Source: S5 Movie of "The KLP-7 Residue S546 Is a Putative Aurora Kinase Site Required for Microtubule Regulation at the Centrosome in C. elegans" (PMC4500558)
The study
The authors examine embryos of a klp-7 deletion mutant, tm2143, in meiosis and the first mitosis. They then put GFP-tagged KLP-7 transgenes, normal or altered at possible Aurora kinase sites, into that mutant to test which parts of the protein matter.

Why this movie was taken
It shows the first mitosis of a klp-7(tm2143) embryo carrying the unaltered transgene, GFP::KLP-7(WT), as the reference for the altered versions. There is one panel, in greyscale; the only marker is GFP::KLP-7, and there is no separate DNA or microtubule marker. Earlier work detected KLP-7 at centrosomes and at the kinetochores, which in this worm run along the chromosomes. Spinning disk confocal, 60x objective. The printed clock (min:sec) runs from -02:20 to 01:50, which over 51 frames is about 5 s per frame; the event at time zero is not stated. There is no scale bar.

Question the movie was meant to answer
Where is GFP::KLP-7 during the first division of this embryo, and how do the centrosomes and chromosomes move over time?

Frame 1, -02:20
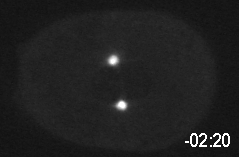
This is a one-cell *C. elegans* embryo preparing for its first mitosis. Two centrosomes nucleate the microtubules that will build the spindle, capture the chromosomes, and reach out to the cortex, where pulling forces position the spindle and later help separate its poles. KLP-7, a kinesin-13, does not walk along microtubules but removes tubulin from their ends, so it can limit how many microtubules persist at centrosomes and kinetochores. In this embryo the only intact KLP-7 should be the GFP-tagged wild-type transgene, and the movie tests where that protein goes and how poles and chromosomes move when it is present.

At this moment KLP-7 is strongly concentrated at both centrosomes, with a weak diffuse pool through the cytoplasm. The centrosomes are already well separated near mid-embryo, but the line between them lies across the long axis. In wild-type embryos the centrosome–pronuclear complex usually rotates onto the long axis before or around nuclear envelope breakdown, so that rotation is probably still to come here. Two dimmer areas flank the line between the centrosomes, separated by a strip at cytoplasmic level. They are probably the apposed maternal and paternal pronuclei, both still excluding GFP::KLP-7. No chromosome-associated signal is distinguishable yet, which fits a stage before breakdown, although without a DNA or envelope marker this remains an inference.

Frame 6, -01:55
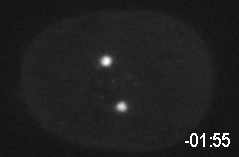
KLP-7 is now reaching the chromosomes, probably because the nuclear envelopes are becoming permeable. The two KLP-7-poor areas fill to cytoplasmic level at different times: one by about -02:10 to -02:05, the other only around -02:00 to -01:55. The two pronuclei therefore probably become permeable about 10 seconds apart. Faint patches of GFP::KLP-7 emerge between and beside the centrosomes from about -02:05 and are clearer by -01:55. They are scattered rather than lined up, as expected if KLP-7 is binding kinetochores on condensed chromosomes that have not yet congressed. Without a DNA marker, that identity is inferred from position and from earlier localization work.

The spindle axis has also begun to turn: one centrosome shifts toward an end of the embryo while the other hardly moves, tilting the pair by less than 10 degrees with little added separation. Dynein pulling on astral microtubules probably drives this, so most of the rotation would follow envelope breakdown. Centrosomal KLP-7 dims by about a fifth at the less mobile pole and hardly at the other; exchange with other pools, bleaching or focal drift could each explain it.

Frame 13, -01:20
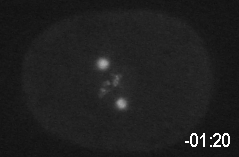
The chromosomes are congressing: in 35 seconds the scattered GFP::KLP-7 patches gather into an irregular band between the poles, lying roughly across the spindle axis. KLP-7 first outlines short, thread-like segments around -01:50, as expected for kinetochores running along condensed worm chromosomes, which strengthens the earlier identification. The segments then brighten and draw inward, most obviously after -01:30, when an outlying one joins the group. KLP-7 is therefore still loading, although compaction and overlap probably add to the brightness. Microtubules from both poles are probably capturing and aligning the chromosomes, with KLP-7 trimming their ends, but the band is still ragged, so this is prometaphase.

The centrosomes approach each other by about a tenth and tilt only a few degrees further toward the long axis. Kinetochore attachments drawing the poles inward could explain the shortening, as could tilt out of the focal plane. Centrosomal KLP-7 keeps fading gradually at both poles, while the chromosomal signal rises; bleaching alone cannot explain that opposite trend, but it may contribute to the fading.

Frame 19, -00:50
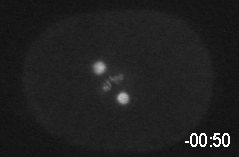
The chromosomes are settling toward the spindle equator, but have not yet formed a tight plate. KLP-7-bearing chromosomes form two clusters on opposite sides of the pole-to-pole axis, with a gap clearest between -01:15 and -01:00. These are probably the maternal and paternal sets: in worm zygotes, remnants of the pronuclear membranes persist between the parental chromosomes during mitosis (PMC8956289). Threads within the clusters keep changing arrangement, and the chromosomal signal no longer clearly rises, so KLP-7 loading there has at least paused.

The poles draw together steadily by about an eighth, while the spindle turns roughly 12 degrees toward the long axis, faster than before. The continued shortening fits chromosome-bound microtubules pulling the poles inward faster than cortical forces separate them, though tilt out of focus could contribute. Cortical dynein acting on astral microtubules probably drives the turn.

Centrosomal KLP-7 turns from fading to rising. Its total signal grows by about two-fifths at the pole that earlier hardly moved and by about a fifth at the other, and both centrosomes widen slightly. Recruitment as the centrosomes mature is the likeliest reading; refocusing could contribute, but bleaching cannot explain a gain.

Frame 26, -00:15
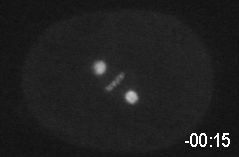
The chromosomes have reached metaphase, or very nearly. The two chromosome clusters join into one bent band by about -00:40, and by -00:30 this is a straight, narrow plate midway between the poles and almost perpendicular to the spindle axis. This suggests balanced, bioriented attachments to both poles. KLP-7 stays on the aligned chromosomes in a beaded, ladder-like pattern, probably kinetochores on individual chromosomes or on sisters facing opposite poles. Its signal in the plate grows by about a third after -00:30, so loading may have resumed, although packing of the chromosomes into the focal plane could contribute. Here it could help regulate microtubule turnover and correct faulty attachments.

The poles now move apart steadily, reversing the earlier shortening: their separation grows by about an eighth while the spindle turns another 10 degrees toward the long axis. The plate shows no split, so this is not anaphase separation. Nearly all the movement belongs to one pole, which advances toward one end of the embryo. Cortical pulling opposed by more firmly attached chromosomes probably explains this, although less tilt out of focus could contribute. Centrosomal KLP-7 gains another 10–20% at both poles.

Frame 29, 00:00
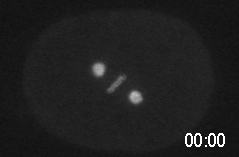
The chromosomes remain at metaphase while the spindle lengthens and turns around them. In the plate, KLP-7 now marks two closely apposed, nearly continuous lines, best explained by sister kinetochore faces directed toward opposite poles. No clear gap has opened between the lines, so the sisters are not visibly separating. Time zero may have been set at or just before anaphase onset, which only later frames can test.

Pole separation grows by another 7%, with the same pole doing most of the moving. The plate shifts with the spindle's midpoint, as expected if attachments to both poles stay balanced while cortical forces pull. That pole probably faces the posterior, where cortical pulling is stronger in wild-type zygotes, but nothing here marks polarity. The spindle turns about 6 degrees closer to the long axis overall; most of this comes before -00:05, and a slight reversal afterward is too small to call rocking. Centrosomal KLP-7 has stopped rising, while the plate's signal still creeps up by about 15%, either from further loading or from tighter packing.

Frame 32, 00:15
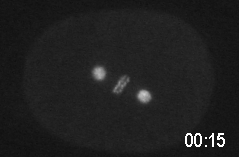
The sister chromatids are probably starting to separate. KLP-7's two closely apposed lines become two beaded rows with a darker gap between them, first discernible around 00:10 and clearer at 00:15, though some spots still bridge it. This fits loss of sister cohesion, probably through separase, and supports time zero as just before anaphase onset. Cohesin is not labelled, and tension stretching still-joined sisters could explain part of this early widening.

The poles separate by nearly another tenth, and the rows do not clearly approach them, so early separation seems to come mainly from spindle elongation. Other worm-zygote work also finds elongation dominant, but reports an early poleward chromosome movement driven by KLP-7 itself (PMC12621997), so small shortening remains possible here. The presumed posterior pole still advances most, but the other pole now swings sideways toward the long axis, turning the spindle about 10 degrees, mostly after 00:05. The chromosomes turn with it and stay midway, suggesting balanced attachments.

KLP-7 remains on both centrosomes and brightens on the chromosomes by about two-fifths in 15 seconds. It is not being released as separation begins; it is probably still loading, although geometry and focus may add to the rise.

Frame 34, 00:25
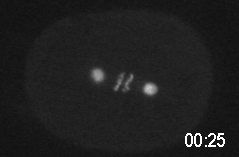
The sister chromatids are now clearly separating, so the embryo is in anaphase. KLP-7's two rows lose their last obvious bridging spots and move to about twice their former spacing in 10 seconds. This supports loss of cohesion rather than mere stretching of joined sisters. Each row stays at a similar distance from its pole while the poles separate by 7–8%, so spindle elongation can account for most of the chromatid movement.

The presumed posterior pole does most of the moving, outward and sideways, turning the spindle another 12 degrees toward the long axis, faster after 00:20. Dynein-based cortical pulling is the likely driver, but a single swing does not establish rocking.

KLP-7 not only persists on the separating chromatids but gains about another fifth, so it could still regulate attached microtubule ends. One end of the posterior row curves back toward the midzone, perhaps a trailing chromatid arm, but no continuous bridge is visible. Both centrosomes retain KLP-7, with the anterior one somewhat dimmer, possibly from defocus.

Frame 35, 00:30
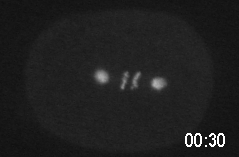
Anaphase continues mainly by spindle elongation. Over 5 seconds the sister chromatids widen their spacing by about a quarter, while the poles separate by roughly 5%. These gains are nearly equal in absolute distance, and each chromatid row stays about as far from its pole, so there is still little sign of chromosome-to-pole shortening.

The whole spindle also shifts toward the presumed posterior. The posterior pole moves furthest, but the anterior pole follows instead of moving outward, leaving the chromatids off-centre. Stronger posterior dynein pulling, transmitted through the chromatid–midzone linkage, probably explains this and strengthens the polarity assignment. The spindle turns another 8 degrees, to within about 10 degrees of the long axis, and the posterior pole continues the same sideways swing.

KLP-7 remains on both rows and both centrosomes. The posterior centrosome becomes broader and less bright, perhaps from mechanical stretching or motion blur. The curved end of the posterior row keeps pace, making a serious lag less likely.

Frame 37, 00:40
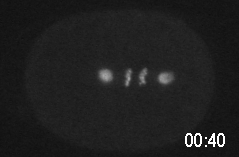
Anaphase continues by spindle elongation while the whole spindle is carried toward the posterior. The sister chromatids widen their spacing by about 30% and the poles separate by about 5%. These are again similar absolute gains, with each KLP-7 row holding its distance from its own pole. Shortening of chromosome-to-pole microtubules therefore still contributes little visibly.

Both poles shift posteriorly, mostly after 00:35, but the posterior pole goes almost twice as far. Stronger posterior dynein pulling probably drags the anterior half along through the midzone linkage. The spindle turns only about 5 degrees more, bringing it almost parallel to the long axis. The posterior pole's sideways swing is slowing and has not reversed, so rocking remains unproven.

KLP-7 still increases slightly on the two rows and holds level on the anterior centrosome, but falls by about 15% on the posterior one. That centrosome is again elongated along the spindle axis while the anterior one stays round, perhaps reflecting asymmetric pulling on its pericentriolar material; some of its dimming could be defocus. The spur on the posterior row keeps pace, with no KLP-7-marked bridge behind it.

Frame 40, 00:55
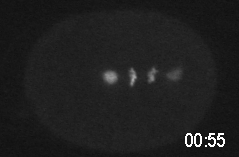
The spindle is now rocking: cortical forces swing the posterior pole sideways as well as drawing it posteriorly. The pole moves off to one side by 00:45 and pauses there until 00:50. It then crosses back over the long axis within 5 seconds, turning the spindle about 9 degrees, while the anterior pole shifts slightly the opposite way. This reversal supplies the evidence for rocking that was missing before, and probably reflects dynein pulling alternately on astral microtubules on opposite sides of the cortex.

The sister chromatids widen their spacing by about 30% and the poles separate by about 9%, again nearly equal absolute gains. Anaphase therefore still proceeds mainly by spindle elongation, and the posterior pole advances about twice as far as the anterior.

KLP-7 remains on both chromatid rows and both centrosomes. The posterior centrosome abruptly dims to less than half and becomes wedge-shaped during the fast swing. Defocus, motion blur or stretching of its pericentriolar material is more likely than sudden KLP-7 loss, since the anterior centrosome hardly changes.

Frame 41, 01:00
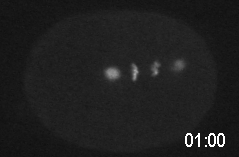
The posterior pole continues its rocking swing in the same direction, and the sideways pull now carries the whole spindle off the long axis. The posterior pole moves about twice as far sideways as it advances posteriorly. The anterior pole shifts the same way by about a third as much, rather than counter-swinging as before, so the spindle turns only about 5–6 degrees. A temporary excess of dynein pulling on one side of the posterior cortex, transmitted through the midzone, probably explains this.

Anaphase elongation keeps its pace: the poles separate by about 5% and the chromatid rows by about 9% in 5 seconds, although the blurred posterior centrosome makes the pole estimate less certain. Neither row approaches its pole, so chromosome-to-pole shortening remains undetectable.

KLP-7 persists at all four sites. The posterior centrosome becomes round again, so its wedge shape was transient, as expected from stretching or motion blur. It stays dimmer than the anterior centrosome, and the neighbouring chromatids also look softer, favouring defocus of the posterior half over selective KLP-7 loss.

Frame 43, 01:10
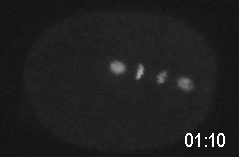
The spindle reverses its rocking and now pivots sharply: the posterior pole swings back across the long axis while the anterior pole moves the opposite way. The spindle turns about 20 degrees, roughly two-thirds of it after 01:05, when the posterior pole's sideways motion accelerates. Dynein pulling has probably gained the advantage on the opposite side of the posterior cortex. This second reversal strengthens the case for sustained rocking rather than a single correction. The anterior pole also drifts posteriorly, mostly after 01:05.

Anaphase elongation now slows: over 10 seconds the poles separate by about 2% and the chromatid rows by about 7%, small but similar absolute gains. Neither row approaches its pole, so chromosome-to-pole shortening remains undetectable. The rows turn with the spindle, showing that they stay mechanically coupled to it.

KLP-7 remains on both rows and both centrosomes. The posterior centrosome regains brightness by 01:05, which supports defocus rather than KLP-7 loss as the cause of its earlier dimming. Its signal now looks patchy, perhaps because pulling is loosening its pericentriolar material. No furrow is visible yet.

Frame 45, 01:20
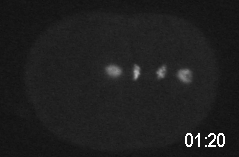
The spindle is still rocking, and the cortical pulling reverses again. The posterior pole first continues its previous swing until 01:15, turning the spindle 6 degrees further, then sweeps back by 01:20. That return turns the spindle about 16 degrees, almost parallel to the long axis, while the anterior pole moves the opposite way. Repeated reversals fit dynein pulling alternately from opposite sides of the cortex.

The sister chromatids widen their spacing by roughly 10% and the poles by 2–3%. The anterior row holds its distance from its pole, while the posterior row may be slightly closer; that is too small to establish chromosome-to-pole shortening.

The cortex now appears to dip shallowly on one side near mid-length, probably the start of the cleavage furrow, which signals from the midzone and asters would position.

KLP-7 stays on both rows and both centrosomes. In the posterior centrosome, the patchiness becomes a dim centre within a brighter, outward-open rim, which strengthens the idea that pulling is loosening its pericentriolar material.

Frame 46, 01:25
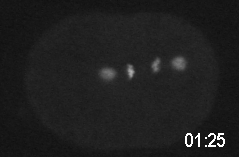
The rocking swing continues in the same direction: the posterior pole crosses to the other side of the long axis, turning the spindle about 12 degrees, while the anterior pole moves the opposite way by roughly a quarter as much. Dynein pulling from one side of the posterior cortex probably still dominates.

The whole spindle also slides anteriorly by about 8% of its length, reversing its earlier posterior drift, while the embryo's outline stays put. Stronger anterior pulling, weaker posterior pulling, or cytoplasmic flow accompanying early furrowing could explain this; the shallow cortical dip persists but barely deepens.

Elongation continues slowly: the poles separate by about 2% and the chromatid rows by about 5%, again similar absolute gains. Neither row moves closer to its pole, so slight posterior chromosome-to-pole shortening is not supported.

KLP-7 remains at all four sites, but the anterior centrosome loses about a fifth of its signal in 5 seconds without becoming broader, more than the other sites lose. Release as the embryo leaves mitosis could explain this, as could a shift in focus. The posterior centrosome is round and more evenly filled again, so its open rim was transient, and my reading of progressive loosening of its pericentriolar material is weakened.

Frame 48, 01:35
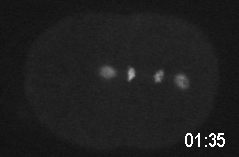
The spindle reverses its rocking again, so the cortical pull on the posterior pole has probably shifted back to the opposite side. The swing begins slowly, turning the spindle only about 3 degrees by 01:30, then about 12 more by 01:35 as the posterior pole crosses the long axis. The anterior pole moves the opposite way by only about a tenth as much. The posterior pole runs slightly ahead of its chromatids, bending the spindle's posterior half, as expected if force acts on the pole and reaches the chromatids through it.

The anterior slide has stopped. The poles separate by about 3% and the chromatid rows by about 7%, and neither row approaches its pole.

KLP-7 persists at all four sites, with the anterior centrosome no brighter than before. The posterior centrosome dims by about 15% and again shows a darker interior, so its hollow look recurs; loosening pericentriolar material remains possible, as does defocus. The furrow dip is still shallow, with perhaps a faint counterpart opposite.

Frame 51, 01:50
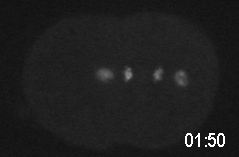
The embryo is beginning cytokinesis while spindle rocking weakens. The cortex now indents more deeply on one side, and a counterpart is clear opposite, confirming the earlier tentative furrow. Actomyosin contraction probably drives this ingression. Both indentations lie nearer the anterior chromatids than the centre of the midzone, perhaps because astral signals help set the initial site on this posteriorly displaced spindle.

The posterior pole finishes its previous swing by 01:40, turning the spindle about 5 degrees, then returns about 9 degrees over 10 seconds without crossing the long axis. This slower reversal suggests weakening cortical pulling. The poles separate by about 3% and the chromatids by about 6–7%, with no clear chromosome-to-pole shortening.

KLP-7 remains at all four sites to the movie's end but dims at all of them: both centrosomes lose about 15% and the chromatids about a fifth. The cytoplasmic pool stays level, so general bleaching is unlikely; gradual release at mitotic exit, or defocus, could explain it. The posterior centrosome keeps its darker interior and becomes wider across the spindle axis than along it, while the anterior one is stretched along the axis. This strengthens the case for remodelling of pericentriolar material; in other work cortical pulling opens holes in it at mitotic exit (PMC6684319) and flattens the posterior centrosome (PMC13643532).

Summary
The one-cell embryo's spindle uses KLP-7-bearing poles and chromosomes to organize microtubules, while probable cortical dynein pulling positions it. KLP-7 starts at both centrosomes (-02:20), which lie across the long axis beside two KLP-7-poor areas, probably the apposed pronuclei. It appears on chromosomes from about -02:05, probably as the nuclear envelopes become permeable. The chromosomes congress, initially in two clusters that are probably the parental sets, and form a plate by -00:30. The poles approach each other until about -00:50, then separate.

Sister chromatids begin separating around 00:10–00:15 and are clearly apart by 00:25, supporting time zero as close to anaphase onset. From 00:30 to 01:50, the poles and chromatid rows gain nearly equal distance while each row stays about as far from its pole. Spindle elongation therefore drives most separation. The spindle reaches the long axis around 00:40, shifts posteriorly until about 01:10, slides partly back by 01:25, and rocks from about 00:45, with swings weakening by 01:50. Furrowing probably starts near 01:20 and is clear on both sides by 01:50, but cytokinesis is unfinished.

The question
The movie answers localization and movement clearly at this resolution. GFP::KLP-7 stays on both centrosomes throughout and joins the chromosomes at about -02:05, remaining there through anaphase. Its levels change: centrosomal signal falls until about -01:20, rises into metaphase, then declines to under half its metaphase level by 01:50. Chromosomal signal roughly doubles between 00:00 and 00:50, more than histone signal rises in the comparison movies (about 1.3–1.5-fold), so geometry alone probably does not explain it. A plate is evident at -00:15, separated rows at 00:30, and widely spaced chromatid masses at 01:10 and 01:50. No distinct midzone signal is visible.

Between 00:05 and 00:25 the poles separate by about 14%, as in the wild-type comparison embryo (S3), against about 40% in the untransformed mutant embryo (S4), whose spindle breaks. This fits rescue of that defect, but single embryos carrying different markers cannot establish it. Chromosome and kinetochore identity is answered only partly, because there is no DNA or kinetochore marker. The cytoplasmic signal stays nearly level, which argues against general bleaching, but local turnover and defocus remain unresolved.

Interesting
1. The spindle is still roughly 40 degrees off the long axis at metaphase (-00:15) and finishes turning during anaphase; at the same clock time the S3 wild-type spindle is within about 10 degrees and the S4 mutant about 15. Weak early positioning forces or the embryo's rounded, perhaps compressed shape could explain this. The delay is clear; its cause is not. Measure many uncompressed wild-type, mutant and transgenic embryos.

2. The posterior centrosome repeatedly shows a darker interior late on (01:20, 01:35–01:50) and widens across the spindle axis, while the anterior one stays filled but stretches along it. Cortical pulling is known to open and flatten pericentriolar material at mitotic exit (PMC6684319, PMC13643532), but defocus could contribute, and γ-tubulin in the S3 embryo also looks hollow, most clearly at the anterior. My confidence is moderate. Image z-stacks with a tagged pericentriolar protein, and reduce cortical pulling with *gpr-1/2* RNAi.

3. The furrow first indents near embryo mid-length, level with or just anterior to the anterior chromatids, although the midzone lies more posteriorly (01:50). Astral cues may initially outweigh midzone cues. The offset is fairly clear; the mechanism is speculative, and the furrow may shift later. Follow myosin, microtubules and furrow position to completion, including after midzone disruption.

